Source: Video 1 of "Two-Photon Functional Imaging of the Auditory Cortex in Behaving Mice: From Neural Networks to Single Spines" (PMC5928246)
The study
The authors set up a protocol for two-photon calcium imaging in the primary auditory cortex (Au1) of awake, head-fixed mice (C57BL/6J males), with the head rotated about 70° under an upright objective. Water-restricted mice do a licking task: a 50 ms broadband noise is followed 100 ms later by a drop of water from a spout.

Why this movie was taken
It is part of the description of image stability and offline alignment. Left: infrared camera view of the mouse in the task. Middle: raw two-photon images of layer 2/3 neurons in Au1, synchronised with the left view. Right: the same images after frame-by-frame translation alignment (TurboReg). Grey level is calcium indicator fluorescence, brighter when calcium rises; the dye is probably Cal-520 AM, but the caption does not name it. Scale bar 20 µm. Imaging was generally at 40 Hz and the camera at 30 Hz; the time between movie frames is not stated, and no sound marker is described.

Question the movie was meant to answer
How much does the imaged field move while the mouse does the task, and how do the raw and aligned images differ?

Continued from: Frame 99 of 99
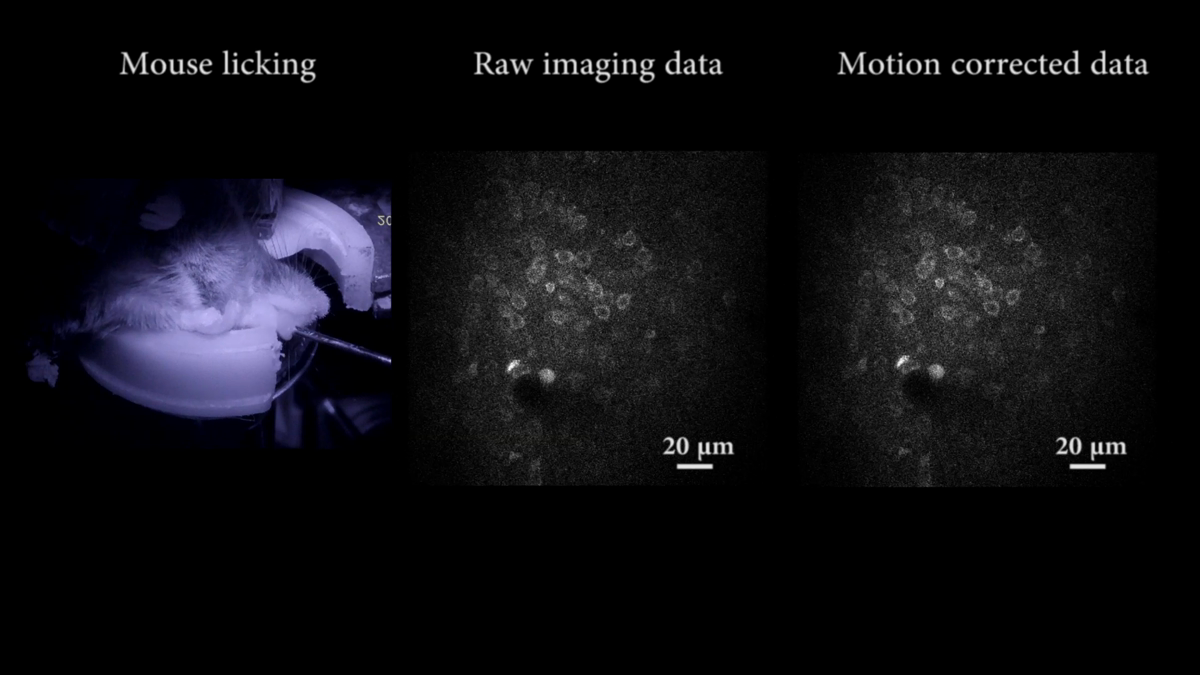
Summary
Layer 2/3 auditory neurons report calcium through fluorescence, but in this awake mouse they ride on soft brain that shifts inside a fixed skull. The cortex swung as a unit by about 5 µm in the opening frames (1-9), then settled while the mouse was still (17-27, within about half a micrometre). Licking began at frame 28, and the tongue came out six times by 39. The brain was pushed up to about 11 µm from its resting place by 42. The speaker symbol (37-39) came on after this bout had begun. When licking stopped, the brain rebounded 6-7 µm in one step (43) and relaxed back by 48. Swings of 4-5 µm without licking followed (51-54), then another quiet spell (58-69). A second bout ran from 72 to 99 with ten clear tongue protrusions and no symbol, and the brain was again displaced, by up to about 10 µm. Three cells gave clear calcium-like transients: one at the field's edge and one nearer the vessel at 31-50, and a second edge cell at 2-10 and again at 52-63.

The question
The movie answers most of it. In the plane, raw cells usually move less than 5 µm per step, with a largest single step of 6-7 µm (42-43) and a total range of about 11 µm, roughly one cell body. Quiet stretches are almost motionless. Alignment holds the field within about 1 µm on average and local parts within 1-2 µm. It leaves depth movement: somata change outline equally in both fields at 15, 30, 43, 76 and 92. This refocusing largely follows the sideways displacement, as if one push moved the brain along an oblique path, though the two separate at times (92-98). The size of the depth shift cannot be measured from one plane. In other mouse cortex, depth shifts of several micrometres are known to disturb signals, and licking is a recognised source of brain movement (PMC7318612).

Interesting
First, the brain leaves its resting position during both lick bouts, starting just after the first jaw or tongue movement, and relaxes when the first bout ends. Yet steps with the tongue out are no larger than the other steps in a bout. A sustained push from jaw, neck or bracing muscles fits better than a jolt from each stroke. My confidence is moderate with two bouts, and swings at 2-7 and 51-54 show that licking is not required. Jaw muscle recordings and force sensors, analysed over many bouts, would test it.

Second, the transients rise in two to four frames, decay over about four to ten, and keep a fixed outline. Frames with the same section and position in the second bout show the first bout's active cells dark, so refocusing does not explain them. I am fairly confident these are calcium events. Those of the first bout peaked at 33-36, before the marked noise, along with a brightening of several percent across the cluster; they may be spontaneous or linked to licking. The second edge cell was active without either. No response to the noise could be seen. Repeated trials with a calcium-independent marker would separate sound, licking and motion.

Third, the mouse licked before the symbol, kept its rhythm through it, and later licked for a long bout with no symbol. It may be anticipating water or licking spontaneously. Confidence is low to moderate with one cue; logging lick contacts while varying cue timing and omitting water would distinguish these.

